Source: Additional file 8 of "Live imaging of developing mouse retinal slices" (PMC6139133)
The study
The authors set up a method to culture 200 µm vibratome slices of early postnatal mouse retina in agarose and film them in cross-section on an inverted confocal microscope. They use it to follow cell behaviour during retinal development, including the movement of progenitor nuclei during the cell cycle.

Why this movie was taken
It is the Cyclin D1 knockout (Cyclin D1−/−) case, to be compared with a separate wild-type movie. The slice is from a newborn (P0) mouse carrying the Fucci cell cycle reporter Azami Green (green), which labels nuclei of progenitors in late S and G2 phase; other cells are not labelled. Single panel, retina in cross-section; the frames do not label the layers or which side is apical. Z-stacks of 6 images covering 14.4 µm were taken every 10 min, from 0 to 700 min (clock printed in the frames). Playback 10 frames per second. Scale bar 20 µm.

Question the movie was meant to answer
Without Cyclin D1, how do the green nuclei behave over time, in what direction and how fast do they move, if at all, and does this differ from wild type?

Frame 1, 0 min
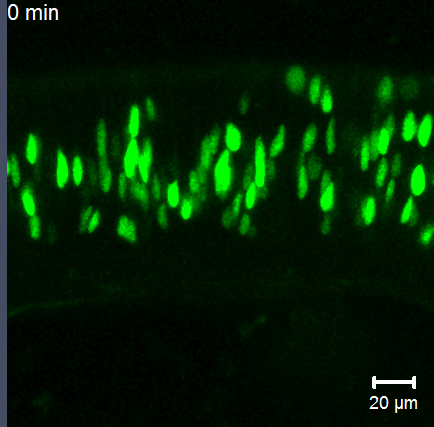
These are retinal progenitors, elongated cells spanning the neuroblastic layer of a newborn retina. Their nuclei normally travel with the cell cycle: S phase occurs deeper toward the basal side, the G2 nucleus moves to the apical surface, and the cell rounds up and divides there before its daughters' nuclei move back. Azami Green reports only late S and G2, because the Fucci probe builds up through S phase and is destroyed around mitotic exit, so G1 progenitors and neurons stay dark between the lit nuclei. Cyclin D1, with Cdk4/6, drives G1 progenitors into S phase, and its loss is known to leave a small, hypocellular retina. The movie asks whether progenitors that do reach S/G2 without it still move normally.

At this moment many mutant progenitors are in late S/G2, so S-phase entry does not strictly need Cyclin D1. Most labelled nuclei are spindle-shaped and aligned across the tissue, as expected of nuclei squeezed inside thin radial processes. A few lie at the upper margin, one large, round and dim, probably nearing or in mitosis. I therefore infer that this margin is apical, and that the unlabelled zone on the opposite side holds mostly postmitotic inner retina. A still cannot show direction or speed.

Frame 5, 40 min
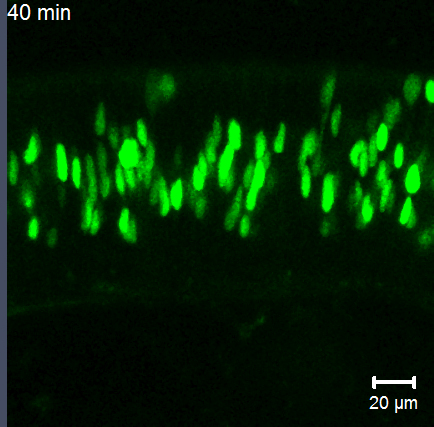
Mutant G2 nuclei make rapid, directed runs to the upper margin, so this late step of nuclear migration survives without Cyclin D1. One covers about 14 µm in 10 min; two neighbours travel about 18 µm over 30–40 min. Most deeper nuclei only jitter, fitting late S or early G2 cells not yet committed to a run. Dynein or actomyosin probably drives these runs, as in other neuroepithelia.

Several cells at the margin then follow a shared sequence: the compact nucleus turns dim and spread out with a thin tail pointing inward, becomes round and faint, then vanishes within tens of minutes. I read this as nuclear envelope breakdown releasing Azami Green into the cytoplasm and basal process, then mitotic rounding and APC/C-driven reporter destruction. Leaving the imaged volume could hide one cell, but hardly the repeated sequence. This strengthens the view that the margin is apical, although daughters are dark and division itself is not seen. Comparison with wild type needs its own movie.

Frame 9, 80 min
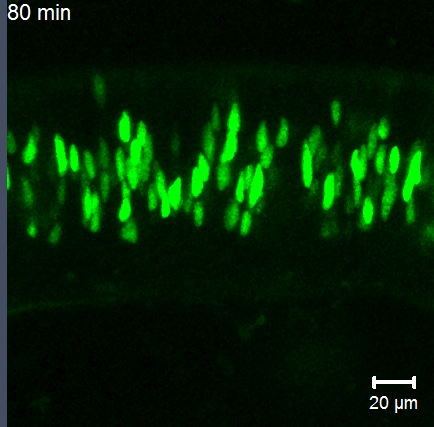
Mutant progenitors keep cycling through apical arrival and reporter loss, and one cell now shows the order well. A compact, bright G2 nucleus reaches the margin by 50 min, about 10 µm above its likely starting point, with a dim streak behind it. By 60 min the signal fills a large, faint profile, by 70 min a rounder one, and by 80 min it is gone. This supports envelope breakdown, mitotic rounding, then reporter destruction within about 30 min. Most cells lit at the margin at 40 min have also gone dark, though those at the slice edge may have left view.

Not every approach is fast. One dim nucleus climbs steadily about 15 µm over 40 min, roughly 0.4 µm/min, while its neighbour gains only a few micrometres. Run speed therefore varies between mutant cells, perhaps because of differences in G2 timing or crowding. Most deep nuclei still jitter, and no labelled nucleus makes a clear basal run, as expected if basal return happens mainly in reporter-negative daughters.

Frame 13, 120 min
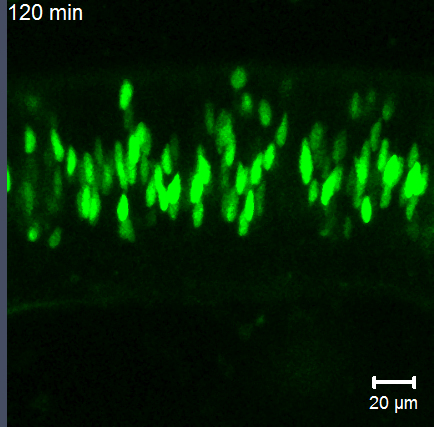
Mutant progenitors keep delivering G2 nuclei to the apical margin, and two cells now show that a run can have a slow start and a fast phase. One bright nucleus creeps only about 4 µm from 80 to 110 min, then jumps about 10 µm by 120 min with a dim tail behind it. Another rises roughly 19 µm over the interval, fastest between 90 and 100 min (about 8 µm), then dims and rounds at the margin by 120 min, probably entering mitosis. A third climbs steadily, about 12 µm in 30 min, so paces still differ.

The slow climber noted earlier fades by 100 min, and a neighbour at the margin appears, broadens and vanishes between 90 and 120 min, again fitting mitotic reporter loss.

Some equally bright deep nuclei barely move, so high Azami Green alone does not predict departure; a later G2 signal, perhaps Cdk1 activity, may trigger the run. No sustained basal run appears.

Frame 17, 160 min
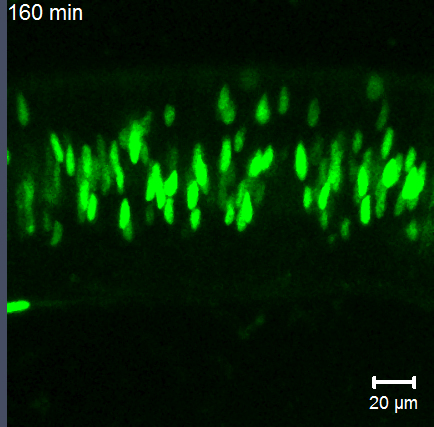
Mutant G2 nuclei still switch abruptly from waiting to running, which argues for a trigger within each cell. One deep nucleus barely moves until 140 min, then appears to rise about 19 µm in 20 min. Another holds its depth for 30 min before advancing about 10 µm in the last 10. Others vary: one climbs about 21 µm over 40 min, slowing partway, while a nearby nucleus lingers roughly 15 µm short of the apical margin throughout.

The bright nucleus that reached the margin by 120 min spreads by 130, rounds faintly by 140 and is nearly gone by 150, repeating the presumed mitotic sequence. No sustained basal run of a labelled nucleus appears.

A different cycling cell enters along the opposite surface, its leading end advancing about 8 µm from 140 to 160 min. Its elongated nucleus lies parallel to that boundary, probably an astrocyte or endothelial cell spreading over the vitreal surface, which supports calling that side basal.

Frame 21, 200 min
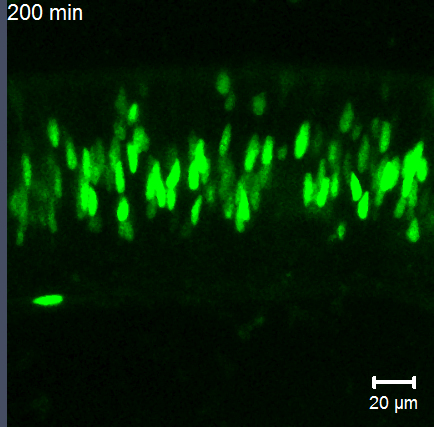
Mutant progenitors clear a batch of G2 nuclei through the apical margin, and most approaches end with loss of Azami Green. Two dim nuclei near the margin climb about 10 and 14 µm over 30 min, fading as they arrive, and are almost gone by 200 min. A third seems to jump about 13 µm by 170 min, broadens by 180 and is gone by 190. Another nucleus is left at its starting depth, but I think the two had overlapped rather than divided, because the upper one then follows the usual premitotic sequence.

Waiting then running recurs in a deeper cell, which barely moves until 180 min and then rises about 13 µm in 10 min. A bright neighbour instead climbs only about 10 µm in 40 min. No labelled nucleus makes a sustained basal run.

The cell on the presumed vitreal surface moves about 16 µm by 190 min, then pauses. A faint process extends ahead of it early on, so it is probably migrating.

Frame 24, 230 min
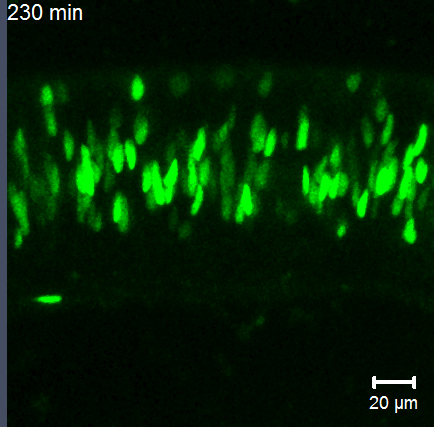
Mutant G2 nuclei again finish their approach in abrupt bursts, so late acceleration looks like a recurring feature of this migration without Cyclin D1. One bright nucleus creeps about 2 µm per 10 min until 220 min, then gains about 8 µm by 230, still compact as it reaches the apical margin. Another, dimmer, barely advances at first and then appears to jump about 12 µm in the last step. Others are steadier: one climbs roughly 9 µm over 30 min, while a neighbour gains only about 5 µm.

The nucleus waiting at the margin at 200 min sprouts a short inward tail by 210, becomes diffuse by 220 and is a faint round profile by 230, another case of the presumed mitotic sequence.

One deep bright nucleus dims without migrating, more likely by leaving the imaged depth than by exiting mitosis. A mid-depth nucleus shifts a few micrometres up and back, not a sustained basal run. The vitreal cell remains paused.

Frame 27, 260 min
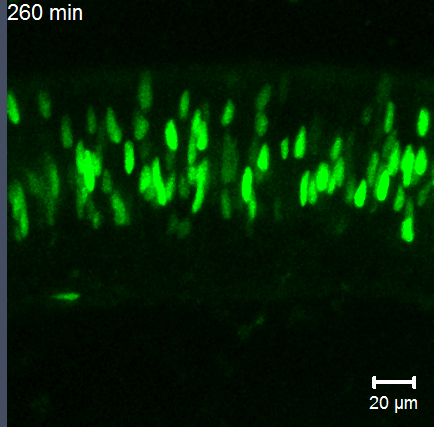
Mutant G2 nuclei keep streaming apically, but late acceleration is not a rule: several slow as they go, which weakens my last reading. A bright mid-depth nucleus covers about 10, 6 and then 4–5 µm in successive steps, about 20 µm overall and still short of the margin. Another emerges from an overlapping neighbour and climbs about 16 µm, also fastest first. A nucleus at the slice edge does the reverse, rising about 18 µm with steps growing from roughly 3 to 8 µm. The force on each nucleus, or the resistance of crowded neighbours, probably varies along its path.

The compact nucleus at the margin at 230 min broadens by 240, is a faint round profile by 250 and is gone by 260, again fitting mitotic exit. A second takes its place by 250, then spreads with an inward tail by 260, probably at envelope breakdown.

No labelled nucleus makes a sustained basal run. The vitreal cell resumes moving, about 8 µm in 30 min, and dims, which could be reporter loss or a change of depth.

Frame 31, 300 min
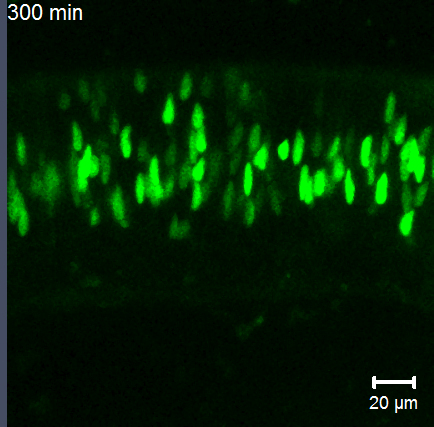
Mutant progenitors are refilling the S/G2 pool as others leave it. Two nuclei, one mid-depth and one deeper, brighten without moving, probably because Azami Green is still accumulating, although drift into the imaged depth could add to it. The mid-depth one goes from moderate to very bright between about 260 and 290 min while holding its depth to within a few micrometres.

Paces stay mixed. A bright nucleus holds still until 270 min, appears to jump about 12 µm by 280, then gains only about 4 and 3 µm, so one run can have a wait, a burst and a slowdown. A dimmer one also waits until 270 min and then climbs about 20 µm in 30 min, fastest at the start. Another rises more evenly, about 13 µm over 40 min. The deepest bright nucleus barely moves.

At the apical margin, the cell with the inward tail at 260 min rounds by 270 and is nearly gone by 280. Another arrives, elongates and dims by 290, and is a faint round profile by 300, fitting the presumed mitotic sequence. I see no sustained basal run.

The vitreal cell fades by 270 and is gone by 280 without visible rounding, so reporter loss and leaving the imaged depth both remain possible.

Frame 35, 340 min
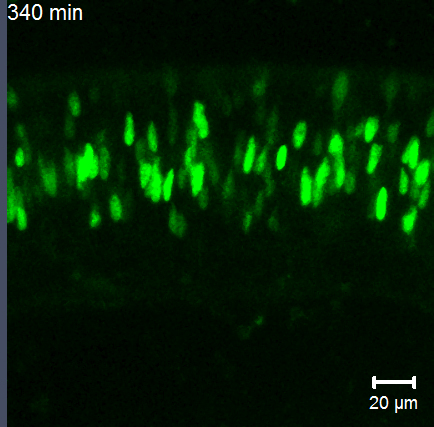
Mutant progenitors still deliver G2 nuclei to the apical margin, but a bright deep nucleus now slips about 7 µm basally over 40 min (0.2 µm/min). The deepest bright nucleus nearby holds its depth, so tissue drift is unlikely. This is the clearest sustained basal movement of a labelled nucleus so far; it is slow, and may be passive displacement by neighbours or late S-phase movement.

Apical paces still differ. One nucleus climbs about 5 µm per 10 min, then slows to 2 (about 16 µm overall). Another waits until 310 min, gains about 7 µm by 320, becomes diffuse by 330 and is a faint apical profile with an inward tail by 340, fitting envelope breakdown.

A nucleus appears near the margin at 330 min and is broad, dim and tailed by 340. It may be the bright deep nucleus lost after 310, which would mean about 36 µm in 20 min, but I cannot link them with confidence; entry from another depth is possible.

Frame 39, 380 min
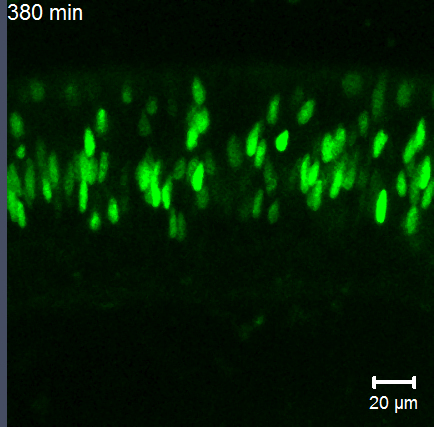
Mutant progenitors send another group of G2 nuclei to the apical margin, with accelerating and steady approaches side by side. One bright nucleus gains about 2 µm by 350 min, then roughly 5 µm per 10 min (about 16 µm in all), and is dim and elongated by 380 min, probably at envelope breakdown. Two neighbours climb about 15 and 17 µm more evenly, dimming as they near the margin.

The tailed apical cell seen at 340 min rounds by 350 and is gone by 360. A second nucleus appears nearby at 360, turns diffuse by 370 and is a faint round profile by 380, repeating the presumed mitotic sequence.

The bright nucleus that slipped basally now nearly holds its depth, which favours passive displacement over a sustained basal run. Among the deepest labelled nuclei, one broad profile resolves into two narrow ones; with no rounding or reporter loss, these were more likely overlapping neighbours than a basal division.

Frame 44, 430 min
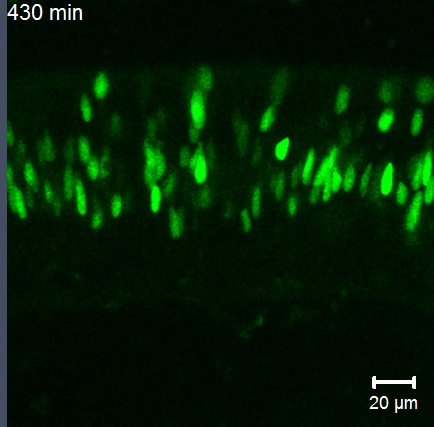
Arrival at the apical margin does not fix when a mutant progenitor enters mitosis. One bright nucleus creeps about 3 µm per 10 min until 400 min, jumps about 13 µm by 410, becomes diffuse with an inward tail by 420 and is a faint round profile by 430. A neighbour instead slows as it nears the margin (about 5, 4, then 1–2 µm per 10 min) and stays compact until about 420 before it too becomes diffuse. Migration and envelope breakdown probably share a G2 clock without one directly triggering the other.

The bright nucleus that lay deepest now climbs about 13 µm over 50 min, so a long-stationary cell was probably waiting rather than arrested. Two nuclei in the same patch of tissue rise about 16 µm each, one gaining half of that in the last step.

A very bright, compact mid-depth nucleus drifts about 4 µm basally while neighbours pass it apically, which fits passive displacement by crowding. The faint round apical profiles of 380 min have largely gone, as expected after mitotic reporter loss.

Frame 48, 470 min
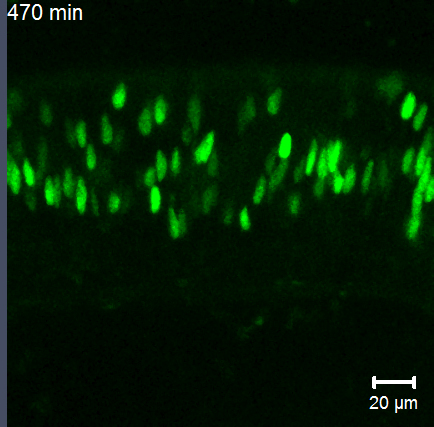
Mutant G2 nuclei still make strong apical runs, and one gives the clearest view yet of a steady approach turning into a burst. A very bright nucleus climbs about 5-6 µm per 10 min until 460 min, then about 18 µm by 470 (some 35 µm overall), so top speed reaches nearly 2 µm/min without Cyclin D1. Azami Green stays bright and nuclear during this, so the burst precedes envelope breakdown.

Its apical neighbour rises until 450 min, then at 460 becomes diffuse above a long, thread-like process reaching inward for roughly 30 µm. By 470 it is a broad, faint apical profile. The lit thread strongly supports reporter spilling into cytoplasm, and suggests the cell keeps a basal process as it enters mitosis. Two other apical cells turn diffuse and tailed by 460 and have nearly gone by 470.

The compact mid-depth nucleus that drifted basally now holds its depth. One deep nucleus slips only a few micrometres basally, probably passively.

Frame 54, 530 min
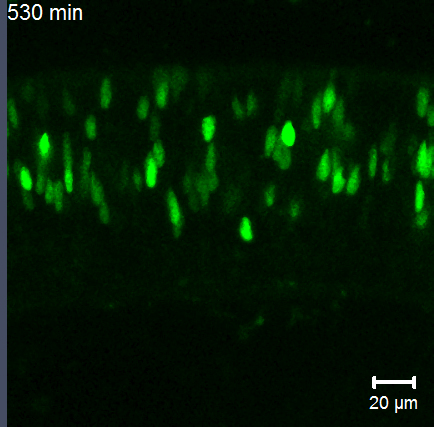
Mutant progenitors repeat last interval's pattern of a steady climb ending in a burst. One nucleus rises about 4–6 µm per 10 min until 510 min, jumps about 14 µm by 520 (roughly 35 µm in 50 min), then becomes faint and broad at the apical margin by 530. A dim nucleus separates from a brighter one it overlapped, climbs about 23 µm from 500 to 520 (more than 1 µm/min) and is also nearly gone by 530. The brighter nucleus advances only about 8 µm, again showing that Azami Green level does not set pace.

The nucleus that burst apically at 470 turns diffuse and tailed by 480, broad by 490 and is lost by 500, so envelope breakdown can closely follow a run. Several neighbours at the margin broaden together by 490 and vanish by 520.

The very bright mid-depth nucleus that once drifted basally now creeps about 5 µm apically, supporting a reversible, passive shift. The deepest bright one slips about 5 µm basally, probably also passively. Another very bright nucleus appears at mid-depth at 530 min inside a hazy patch, so it probably rose into the imaged depth.

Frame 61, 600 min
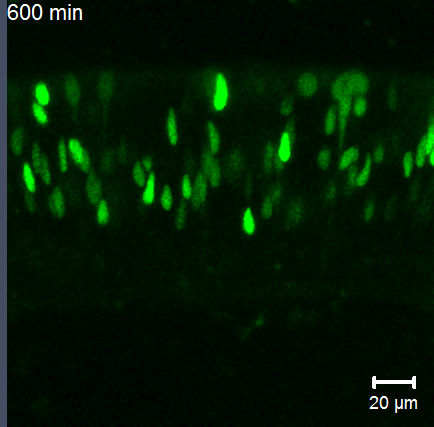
Mutant progenitors bring another cluster of G2 nuclei into mitosis, and several still light an inward process. By 600 min two adjoining cells are broad, dim profiles at the apical margin, and a thread about 25 µm long reaches inward from them. Others nearby are diffuse with finer tails. This again fits reporter spilling into a retained basal process at envelope breakdown.

Paces stay mixed. A bright nucleus gains only about 4 µm by 560 min, then about 13 µm by 600, yet remains compact at the margin. Two adjacent nuclei climb together, roughly 11 µm, turn faint by 580 and are gone by 600. A bright overlapping pair separates when its upper nucleus advances about 8 µm in the last step; both keep their Azami Green, so this is not a division.

The very bright mid-depth nucleus reverses, sinking about 7 µm basally, mostly between 560 and 590 min. It is the nucleus that brightened in place before 300 min and has stayed within about 10 µm of that depth since, so it has spent some five hours brightly lit without departing. Crowding remains the likeliest cause of its shifts, though active movement is not excluded.

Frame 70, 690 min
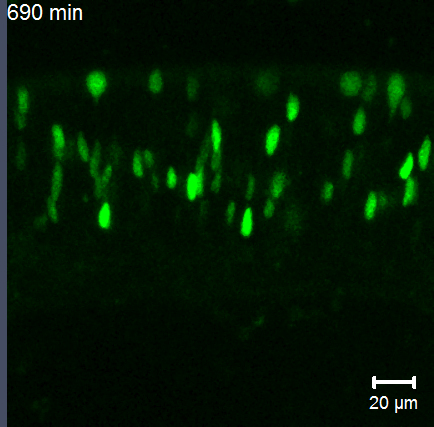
Mutant progenitors are still running their G2 nuclei apically after more than 11 hours, and even a long-stalled nucleus can depart. The very bright mid-depth nucleus, lit and waiting since about 290 min and recently sinking, holds until about 640 min, then rises about 12 µm by 660 and slows short of the margin. It was therefore delayed rather than arrested, and its earlier shifts look more like passive jostling. Another nucleus climbs about 38 µm from 620 to 690 min, holding about 7 µm per 10 min from 630 and reaching nearly 10 µm at 660–670.

The compact nucleus parked apically at 600 min rounds by 620 and is nearly gone by 630. A third, bright nucleus climbs about 27 µm by 660, is a broad apical profile at 680 and is lost by 690, again fitting mitotic exit. A neighbour appears near the margin at 660 min without a visible approach, probably from another depth, then is compact and very bright, tailed by 680 and round by 690.

Two deep nuclei brighten with little movement, probably still accumulating Azami Green before a run. No labelled nucleus makes a clear basal run; whether these speeds differ from normal needs the wild-type movie.

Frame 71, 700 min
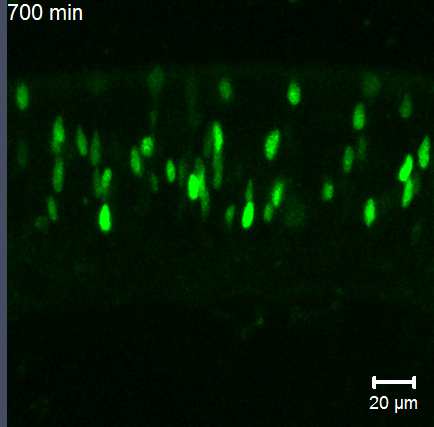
Mutant progenitors are still completing G2 and probably mitosis at the end of the movie. Three bright, broad apical cells, two of them with inward tails at 690 min, lose nearly all their Azami Green by 700, while nearby nuclei stay sharp. Rapid APC/C-driven destruction therefore explains this better than a focus shift. A neighbouring compact apical nucleus turns diffuse and lights a thread reaching about 20 µm inward, again fitting envelope breakdown with a retained basal process.

Behind them, one nucleus climbs about 7 µm and another about 6 µm, while several deep ones shift only 2–4 µm either way. A nucleus also appears near the margin, either after a run of about 23 µm from the cluster below or from another depth.

Over the whole movie, Cyclin D1 loss does not abolish apical migration: labelled nuclei wait, creep or burst at up to roughly 2 µm/min, with no convincing active basal run. The separate wild-type movie shows the same kinds of approach, with similar averages over 40 min and perhaps somewhat faster short bursts.

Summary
Retinal progenitors lacking Cyclin D1 still enter S/G2, and many send their G2 nuclei to the apical margin. Azami Green accumulates in S phase, so lit nuclei waiting at mid or deep levels are probably in late S or early G2. They then leave at different times, by steady climbs, bursts or runs that slow partway, for example 460–470, 510–520 and 640–660 min. Actomyosin or dynein probably supplies the force; in zebrafish retina the premitotic run needs actomyosin rather than dynein (PMC2791877). Neither was imaged here.

At the margin, a compact nucleus turns diffuse, often lights an inward process, becomes a faint round profile and goes dark, commonly within 20–40 min (50–80, 120–150 min). I read this as envelope breakdown, mitotic rounding and reporter destruction; division and daughters are not visible. Some deep nuclei brighten in place, probably refilling the pool (300, 690 min). A labelled cell on the opposite, presumed vitreal surface also advanced, paused and faded (140–280 min); the wild-type slice has similar cells there.

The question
Largely answered for direction, tentatively for speed. Without Cyclin D1, labelled nuclei that travel far go apically, as in the wild-type movie. Many wait or shift only a few micrometres. Steady climbs run at about 0.3–0.7 µm/min, and bursts reach 1–2 µm/min over 10 min. Basal shifts are small and slow (about 7 µm at 300–340 min) and look passive. Basal return of daughters cannot be judged, because they are unlabelled.

The wild-type movie shows the same waits, bursts (about 9–14 µm in 10 min), inward threads and rounding before reporter loss. In automatic tracking of nuclei nearing the margin, the average over up to 40 min was the same, about 0.35 µm/min in both (43 mutant and 48 wild-type arrivals). The fastest 10–20 min stretch tended to be slower in the mutant, by about 15–25%, even after thinning the wild-type tracks to half. That gap varied with the tracking settings and with the part of the movie compared, and there is one slice per genotype. So migration is kept without Cyclin D1; a modest loss of burst speed is possible but not established. The clearest difference is that the wild-type slice holds about twice as many labelled nuclei at the start, which fits the known smaller progenitor pool.

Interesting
1. Progenitors light a thin inward process as their nuclei turn diffuse (460, 600, 700 min), and wild-type cells do too (230–250 min of that movie). They may keep a basal process into mitosis, which a daughter could inherit. Progenitors elsewhere differ: human radial glia keep the process, early human neuroepithelial cells retract it (PMC5290330). Fairly sure for early mitosis. Test: sparse membrane label with a histone reporter, followed through division.

2. One nucleus brightened in place by 290 min, stayed at nearly that depth for almost six hours, then left at 640–660 min, while bright neighbours came and went. A cell-intrinsic G2 trigger, such as Cdk1 activity, may release nuclei, with crowding setting pace. Without Cyclin D1, time outside S phase is longer at P0, attributed mainly to G1 although G2 was not excluded (PMC2694796), so slow S or G2 is worth testing. Sure of the wait, unsure of the cause. Test: a Cdk1 activity sensor, Cdk1 or Wee1 inhibitors, and the same lit-time measurement in wild type.

3. Labelled nuclei fall by roughly 35–50% from 0 to 700 min, depending on the detection threshold. The wild-type count falls by about half or more as well, so this is not evidence of a mutant-specific loss. The wild-type image dims overall, background included, whereas the mutant background stays steady and its brightest nucleus stays saturated until about 660 min; bleaching alone therefore explains the mutant fall poorly. Reduced S-phase entry in culture, faster cell-cycle exit or depth drift could contribute. Low confidence. Test: counts in whole volumes, EdU pulses, cleaved caspase-3 staining and unilluminated controls.

